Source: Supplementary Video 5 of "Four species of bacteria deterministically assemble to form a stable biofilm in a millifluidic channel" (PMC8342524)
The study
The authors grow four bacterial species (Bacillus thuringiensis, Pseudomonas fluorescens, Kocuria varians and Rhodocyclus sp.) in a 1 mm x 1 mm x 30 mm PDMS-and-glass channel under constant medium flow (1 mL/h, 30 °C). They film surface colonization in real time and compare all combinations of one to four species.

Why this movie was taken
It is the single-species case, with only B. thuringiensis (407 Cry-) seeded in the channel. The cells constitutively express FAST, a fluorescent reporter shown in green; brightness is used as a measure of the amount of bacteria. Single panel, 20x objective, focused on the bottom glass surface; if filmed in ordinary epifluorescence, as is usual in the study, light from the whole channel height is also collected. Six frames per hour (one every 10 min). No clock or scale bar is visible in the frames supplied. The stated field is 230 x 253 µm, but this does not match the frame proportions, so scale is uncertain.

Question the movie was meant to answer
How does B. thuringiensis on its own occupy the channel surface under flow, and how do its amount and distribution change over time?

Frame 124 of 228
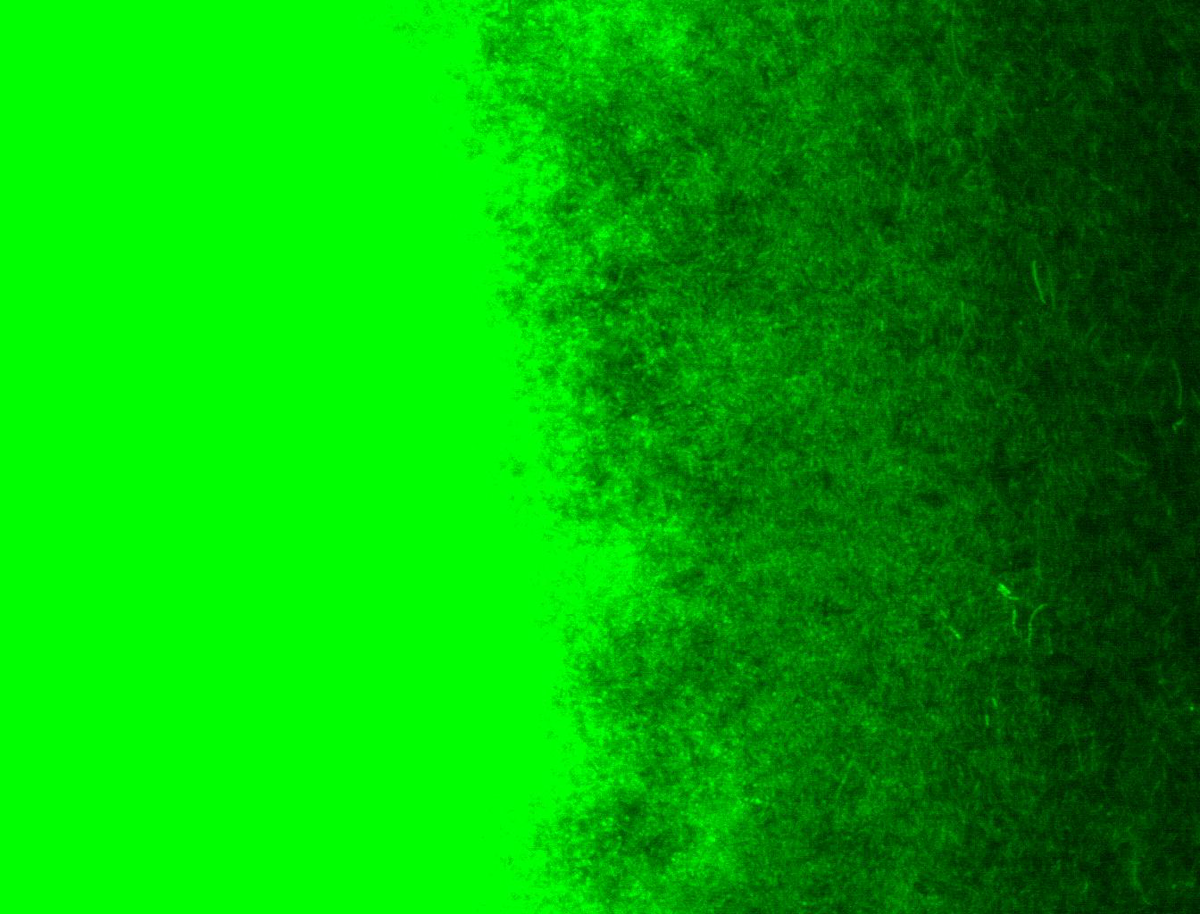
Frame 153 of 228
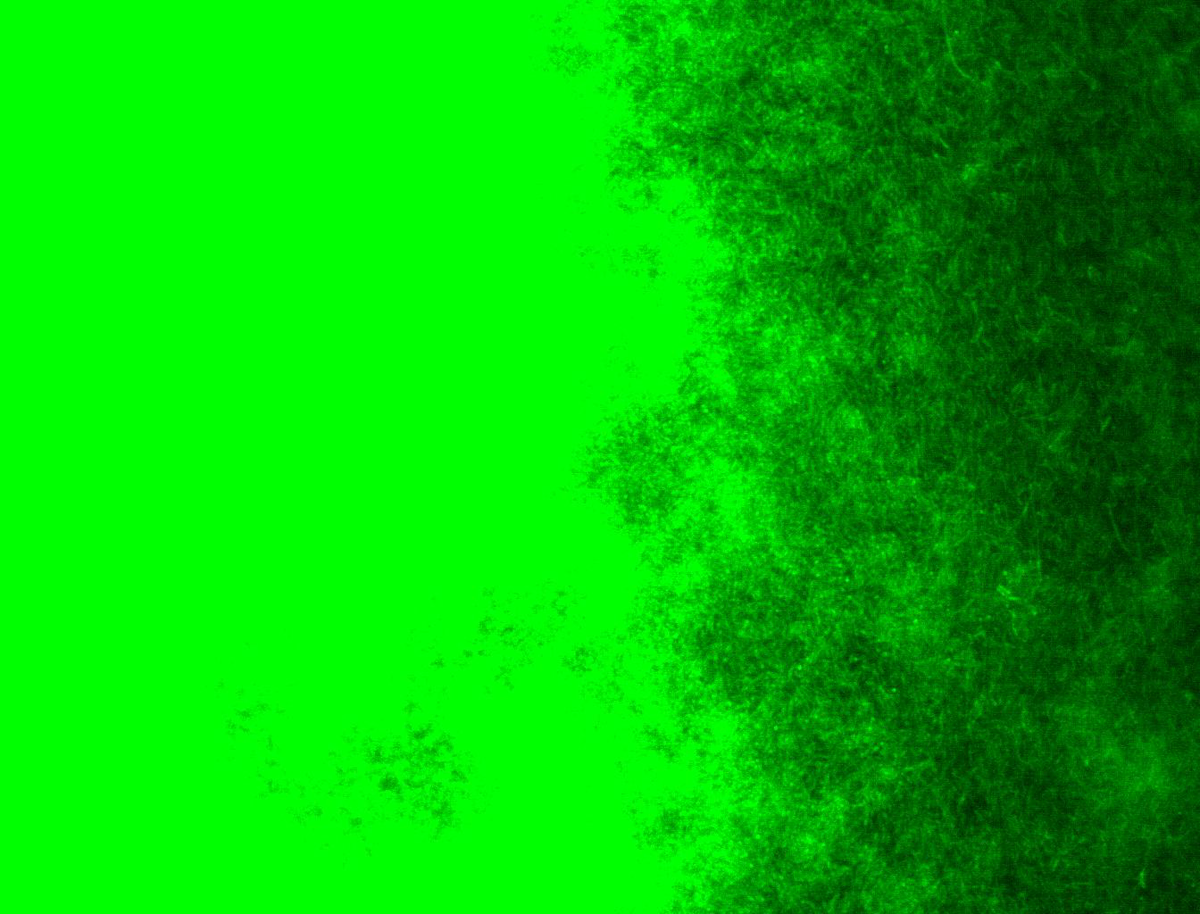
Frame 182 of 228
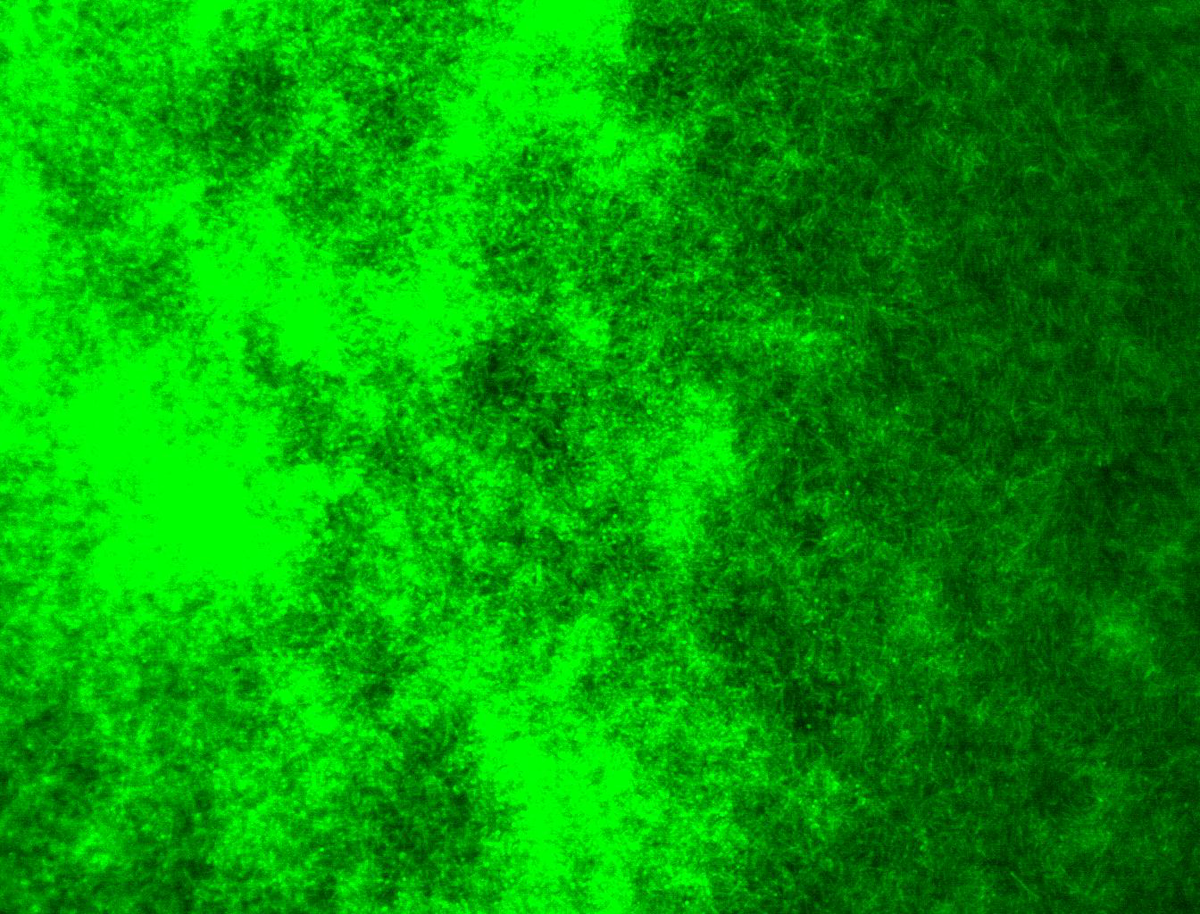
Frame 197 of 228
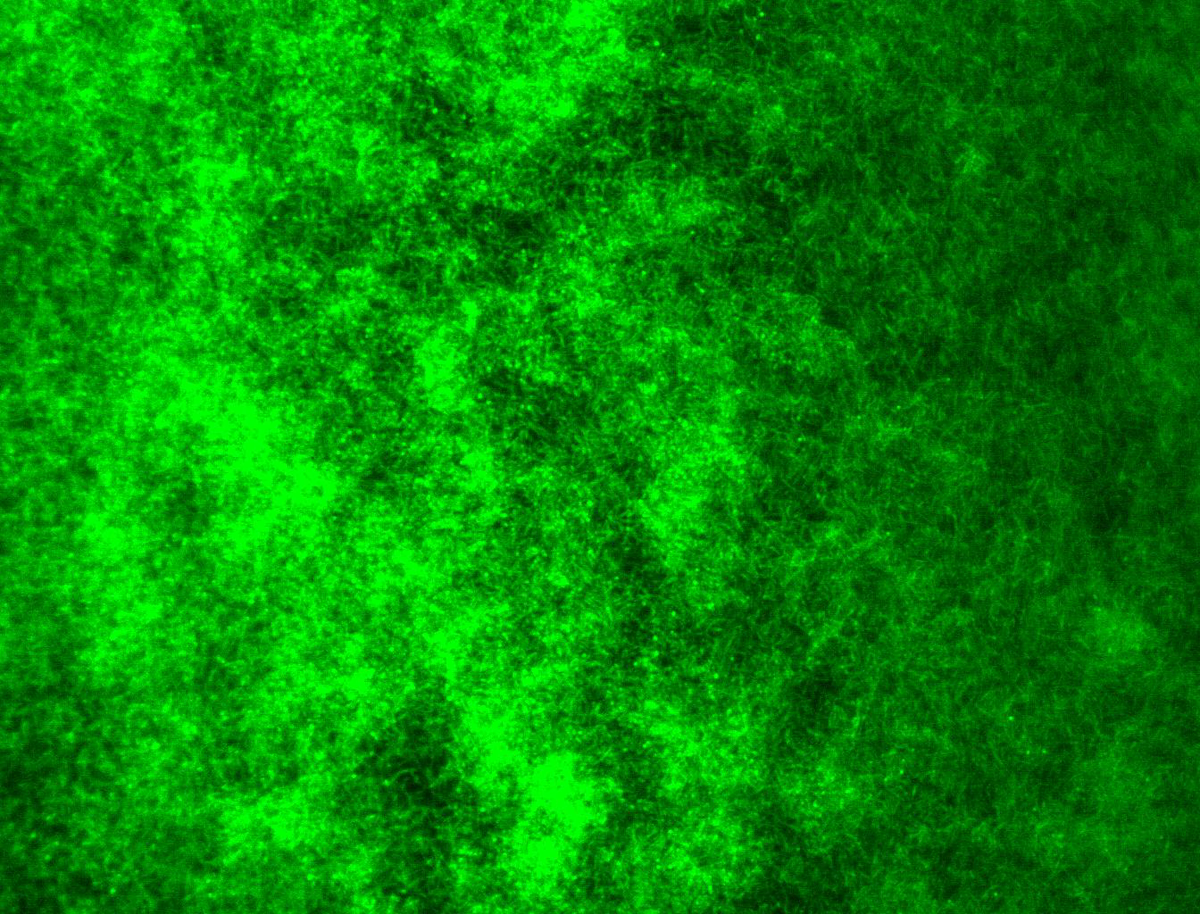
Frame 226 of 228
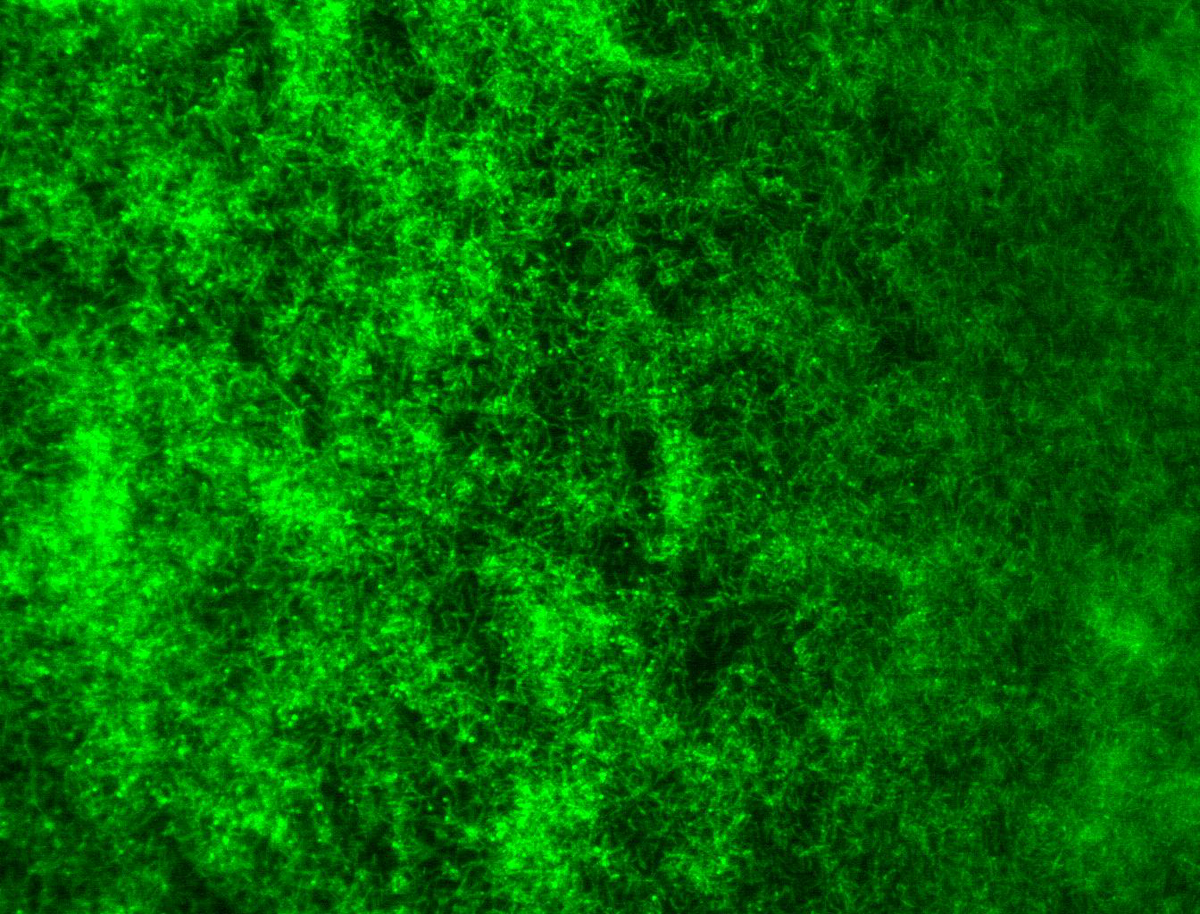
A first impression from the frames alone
Biofilm loss opens as a curved corridor behind the front and isolates a marginal island. Seen: the first unclipped spots appear well behind the lower front (153 to 156). By 163 they form a continuous curved dim band that joins a bay in the front and curls behind a still-clipped island. By 169 the band has widened and branched toward the sheltered side. Established: flow through porous biofilm can concentrate in preferential paths. Inference: medium may have broken through the mass, so local shear along one path widened it, and the margin survived because flow bypassed it. This is more specific than general starvation or edge erosion. Clipping hides any earlier thinning, and patchy death or dispersal could give the same shape.

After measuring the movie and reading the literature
Bacillus biofilm thins from inside, cause unknown
In the one available film of this Bacillus growing alone, the thick biofilm first thins along a bent band behind its edge and leaves a longer-lasting bright patch at the margin, but nothing in the film shows whether flowing liquid, random detachment or cell departure made it.

Bacillus thuringiensis growing alone builds a thick mass on one side of the field and then loses it. Whether flow cut the corridor cannot be tested here: no flow, death marker or replicate was recorded, and this is one event in one movie.

The picture is largely as described. A dim spot appears well behind the front at frames 151-152, followed by a cross-channel arm. At frames 159-160 a bent band joins a bay in the front to the bottom of the field, cutting off a patch of about 50,000-75,000 square pixels at most cut-offs. By 169 the loss has spread left. Splices and drift do not explain it.

Some wording goes too far. The first spot refilled within 20 minutes before thinning for good. The patch was thinning by 165, and the upper near-wall bulk stayed clipped longer. At 160-166 the patch touches the frame edge, so its isolation is not shown. About half of the image is clipped, so thinning may have started earlier.

Is the shape only a display effect? I first thought so, because similar patches appear at eight of nine virtual cut-offs and in 96% of surrogate images when many cut-offs are scanned. A stricter test weakened that. At one cut-off matched to the event, only 25 to 86 of 300 surrogates show such a patch, and none of 300 built from growth-phase frames. A patch also recurs at the same place up to frame 222. The clip sets the outline, but a real trough and marginal patch remain. They belong to the loss phase; other patches form elsewhere later.

Evidence on flow is indirect. The vertical arm lasts and runs along the presumed flow axis, which fits. The cross arm, the refilling, the lack of common cell alignment and the ordinary texture persistence do not favour it. New dimming hugs old dimming, but a smoothly lowering layer does too.

The paper presents this movie as massive random detachment of a fragile biofilm, and reports quickly refilling gaps in its four-species biofilm. Its single-species FAST and separate GFP curves both fall after about 22-25 hours, favouring real loss of cells, although the two separate afterwards. The geometry is not described in what I read. Interior voids from dispersal are known in Pseudomonas.

Conclusion: inside-first, uneven loss is seen once; uneven detachment is the most likely cause (inferred), and flow breakthrough remains possible but untested. The four-species movies cannot show whether it repeats.

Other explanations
1. Flow breakthrough widening a path (first reader), about 0.12.
For: the band links the open side to the frame edge; the vertical arm lasts to the end and runs along the cell-alignment axis (83-92 degrees at frames 20-100, presumed flow axis); the marginal patch outlasts its surroundings; new dimming adjoins old dimming (0.95 within 40 px against 0.18 at 158), though a lowering smooth layer predicts that too.
Against: the cross arm lies across that axis; the first spot closed again; cells in the arms share no axis (coherence 0.01-0.16); fine texture persists there about as well as outside; the bulk outlasted the patch at first. All are indirect: 10-min sampling cannot see flow, and the texture is probably from cells near the glass.

2. Local dispersal, starvation or lysis inside the mass, about 0.15.
For: loss appears inside the mass, as in P. aeruginosa central voids.
Against: refilling; the paper infers no O2 depletion in B. thuringiensis alone. No death or dispersal marker.

3. Fluorescence loss without cell loss, about 0.08.
Against: the right side holds at 83-96 from frame 139 to 223 while the left falls from 255 to 124; GFP also declines.
For: FAST and GFP separate after about 22 h in Supplementary Fig. 6, despite the text calling them superimposable.

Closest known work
Nearest: PMC8342524 (source, opened by passages and figures). Same movie, same loss, called random massive detachment. Left over as unreported: only the geometry (inside-first loss, lasting vertical trough and marginal patch), seen once.
PMC10746223 (opened, passages): P. aeruginosa interiors empty as central voids in native dispersion. Same inside-first character; differs in species, microcolony scale and genetic evidence.
PMC5389662 (opened, passages): same channel design and flow, E. coli; bottom shear 0.42-31.5 mPa across five channel heights controls settlement. No internal breakthrough.
PMC9273218 (opened, passages): swimming bacilli dig transient pores in a foreign host biofilm; single-cell scale, far smaller than this band (over 60 px wide).
PMC4511412 (abstract only): model separating sloughing from slow dispersal.
Three searches for preferential flow paths in biofilms found no matching paper; a recalled work on intermittent paths in porous-medium biofilms was not found or read and is a lead only.

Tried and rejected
My first conclusion, that the corridor and island are set by display clipping, was too strong: the matched single-cut-off test and the patch's recurrence at one place argue against it, and it is withdrawn. Also rejected or not used: splices, drift or global dimming as the cause; predicting first-dim from first-bright time (Spearman -0.37 overall, -0.18 for x<500; clipping blurs both); contact-spread as evidence for flow (not discriminating); cell alignment in the arms (no consistent axis). Late patches are weakly elongated along the wall (autocorrelation at 60 px 0.30 against 0.20), too weak to decide. Videos 1/2 are blind near the wall. In Video 3 the mass jumps from 0 to 60 in transmitted light between frames 26 and 27, a different event. The stated 230 x 253 um field was not used; areas are in pixels.

